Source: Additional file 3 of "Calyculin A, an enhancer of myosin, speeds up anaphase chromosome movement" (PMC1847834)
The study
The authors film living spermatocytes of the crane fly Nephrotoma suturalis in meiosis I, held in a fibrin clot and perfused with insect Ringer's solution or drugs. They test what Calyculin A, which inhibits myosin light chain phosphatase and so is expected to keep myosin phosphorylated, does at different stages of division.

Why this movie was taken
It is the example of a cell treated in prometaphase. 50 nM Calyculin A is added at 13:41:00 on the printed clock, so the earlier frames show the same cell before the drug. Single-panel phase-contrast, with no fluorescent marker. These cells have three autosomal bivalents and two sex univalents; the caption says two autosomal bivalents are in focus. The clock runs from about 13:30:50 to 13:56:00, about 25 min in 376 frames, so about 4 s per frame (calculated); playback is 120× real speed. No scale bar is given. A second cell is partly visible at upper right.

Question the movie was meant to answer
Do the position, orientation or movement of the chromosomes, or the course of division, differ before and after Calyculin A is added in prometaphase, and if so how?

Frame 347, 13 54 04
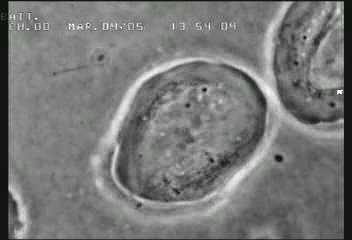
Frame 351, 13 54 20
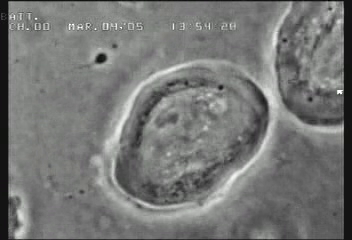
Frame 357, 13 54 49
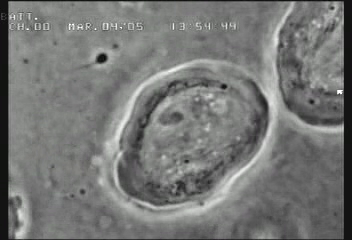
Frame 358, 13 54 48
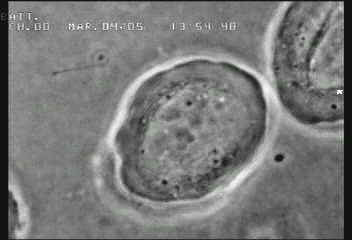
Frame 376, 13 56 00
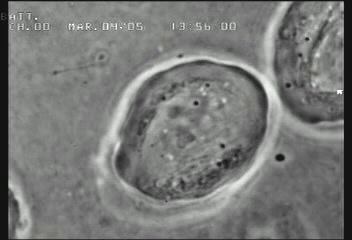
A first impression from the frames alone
A granule-poor bulge travels around the margin of the far cell end, with a notch moving behind it. Seen: a lobe forms at this end, keeps a step at its upper edge through several focal planes, and from frame 358 to 376 the bulge slides from the upper-flank side toward the lower flank while the chromosomes barely move. Before the drug, bulges in this cell swelled and flattened but were not seen to travel. Established: circulating blebs (circus movements) are known in some other cell types, where cortex re-forms on the trailing side while membrane detaches ahead. Inference: unopposed myosin phosphorylation could turn stationary blebs into a travelling one by raising pressure and making cortical repair asymmetric. The background asks only about chromosomes and division, so this cortical behaviour is outside the stated question.

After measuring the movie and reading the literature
Bulge travels along a drug-treated cell's edge
In one dividing insect sperm-mother cell, more than ten minutes after a phosphatase inhibitor was added, a bulge and the two dents beside it slid in the same direction along the visible edge of one cell end, and a weaker dent had probably moved the same way a few minutes before.

What cannot be settled comes first. This is one cell, with no label, washout, inhibitor or solvent control, so the cause and mechanism are untested.

A crane-fly spermatocyte in prometaphase was filmed before and after Calyculin A (added 13:41:00). The first reader reported that a bulge slides along the cell end farthest from its neighbour in the last 19 frames. That is correct. The take (frames 358-376, 72 s) has no splice. A nearby particle and the background shift by no more than 0.3 px, and the particle stays equally sharp; the chromosome region shifts by no more than about 1.3 px. Meanwhile the notch ahead of the bulge moves from 166 to 143 degrees and the notch behind it from 204 to 182 degrees. Focus and drift do not explain it. The lobe ahead flattens as the margin behind it swells with dark, granule-poor cytoplasm.

An earlier notch probably moved the same way in frames 310-325, but it is weak: the cleaner part of that take scores 0.56 against a threshold of 0.7 for one-way travel. The leading notch can be followed back to about frame 326 only by joining takes across refocusing. Two late takes fail the score (-0.26 and 0.15). Repetition is therefore likely rather than shown. No window passes before the drug (0 of 42) or between frames 165 and 303 (0 of 42), where 81% of implanted 4 px travelling bumps, but only 21% of 2 px bumps, are found. Onset is 10-13 minutes after the drug.

Other evidence goes against the first reader's explanation. The movement covers one end only. A concavity on the opposite flank also drifts toward that end, which fits a constriction sliding poleward better than a circulating bleb; neighbouring blebs taking turns are also possible. The anaphase-treated cell gives 0 of 132 windows and the control 0 of 162, with a less sensitive test, and the treated neighbour shows no travel by eye. Myosin is an inference from the drug's known action, and the drug inhibits phosphatases broadly.

The source paper says only that the drug caused membrane blebbing in some prometaphase-treated cells; Figs 3 and 6 do not show this margin. The nearest opened paper describes cortical contraction waves travelling round mouse blastomeres. I found no report for insect spermatocytes in a limited open-access search. This is a real movement in a single cell, and a new instance of a known kind of behaviour. Labelled actin and constant-focus filming of more treated and solvent-treated prometaphase cells would decide its cause.

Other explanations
1. Focus artefact (fixed tilted bulge seen at different depths): rejected for 358-376, not fully for 304-313, and it does explain the jump between 357 and 358 (clock 13:54:49, 13:54:48). About 5% for the clean take.
2. See-saw of neighbouring stationary blebs, one retracting while the next inflates: the lower lobe does fall as the upper rises. Against: both notches shift smoothly by about 22 deg in the clean take. About 20%.
3. Poleward constriction or reshaping of the whole end: a concavity on the opposite, lower right flank also shifts toward the same end, i.e. in the opposite angular sense (about 10-30 to 40-50 deg, poorly traced). A one-way circulating bleb would not predict this. Against: no sequence of notches on that side. About 20%; it would still be travel, but not circus movement.
4. Slow deterioration, compression or handling independent of the drug: cannot be excluded for the cause (not an alternative to the movement).
5. Cell rotation: rejected.

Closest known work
Nearest opened: PMC8982894 (passages): periodic cortical waves of contraction travel round mouse blastomeres, attributed to actomyosin; pulsed contractions in general have periods of 60-200 s. Same: contour change that travels on a minutes scale. Differs: untreated mouse cells, and repeated in many cells. Left as new: only that a bulge travels in one Calyculin-treated insect spermatocyte.
PMC1847834 (opened, source): same cell type and drug; blebbing in one sentence, no travel.
PMC8218814 (opened by keyword): Calyculin A on anaphase crane-fly spermatocytes; no match for bleb, bulge, cortex or protrusion.
PMC3989058 (opened by keyword): bleb review; no match for circus or rotation.
Abstract only: PMC5762918 (travelling cortical waves coupled to membrane shape); PMC4328143 (raised myosin II gives stable-bleb cells).
PMC2064524 could not be opened. Circus movements in embryonic cells are established knowledge; dedicated searches did not retrieve those papers.

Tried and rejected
Cuts found at 303/304, 308-310, 325/326, 332-335, 346-351 and 357/358, with a smaller jump at 311-313; speeds fitted within takes, but notch A's fit (310-325) includes the smaller jump. Focus and drift rejected for 358-376. Radius-residual kymograph replaced by curvature because it depends on the chosen centre. Travel round the whole cell not supported: strong positive scores only for windows starting at 60-150 deg; the window at 240 deg scores -0.82 at low amplitude (0.46 px). Before the onset the largest score by size in the same arc is -0.57 (frames 229-247), i.e. the other way. Neighbour cell judged by eye only.

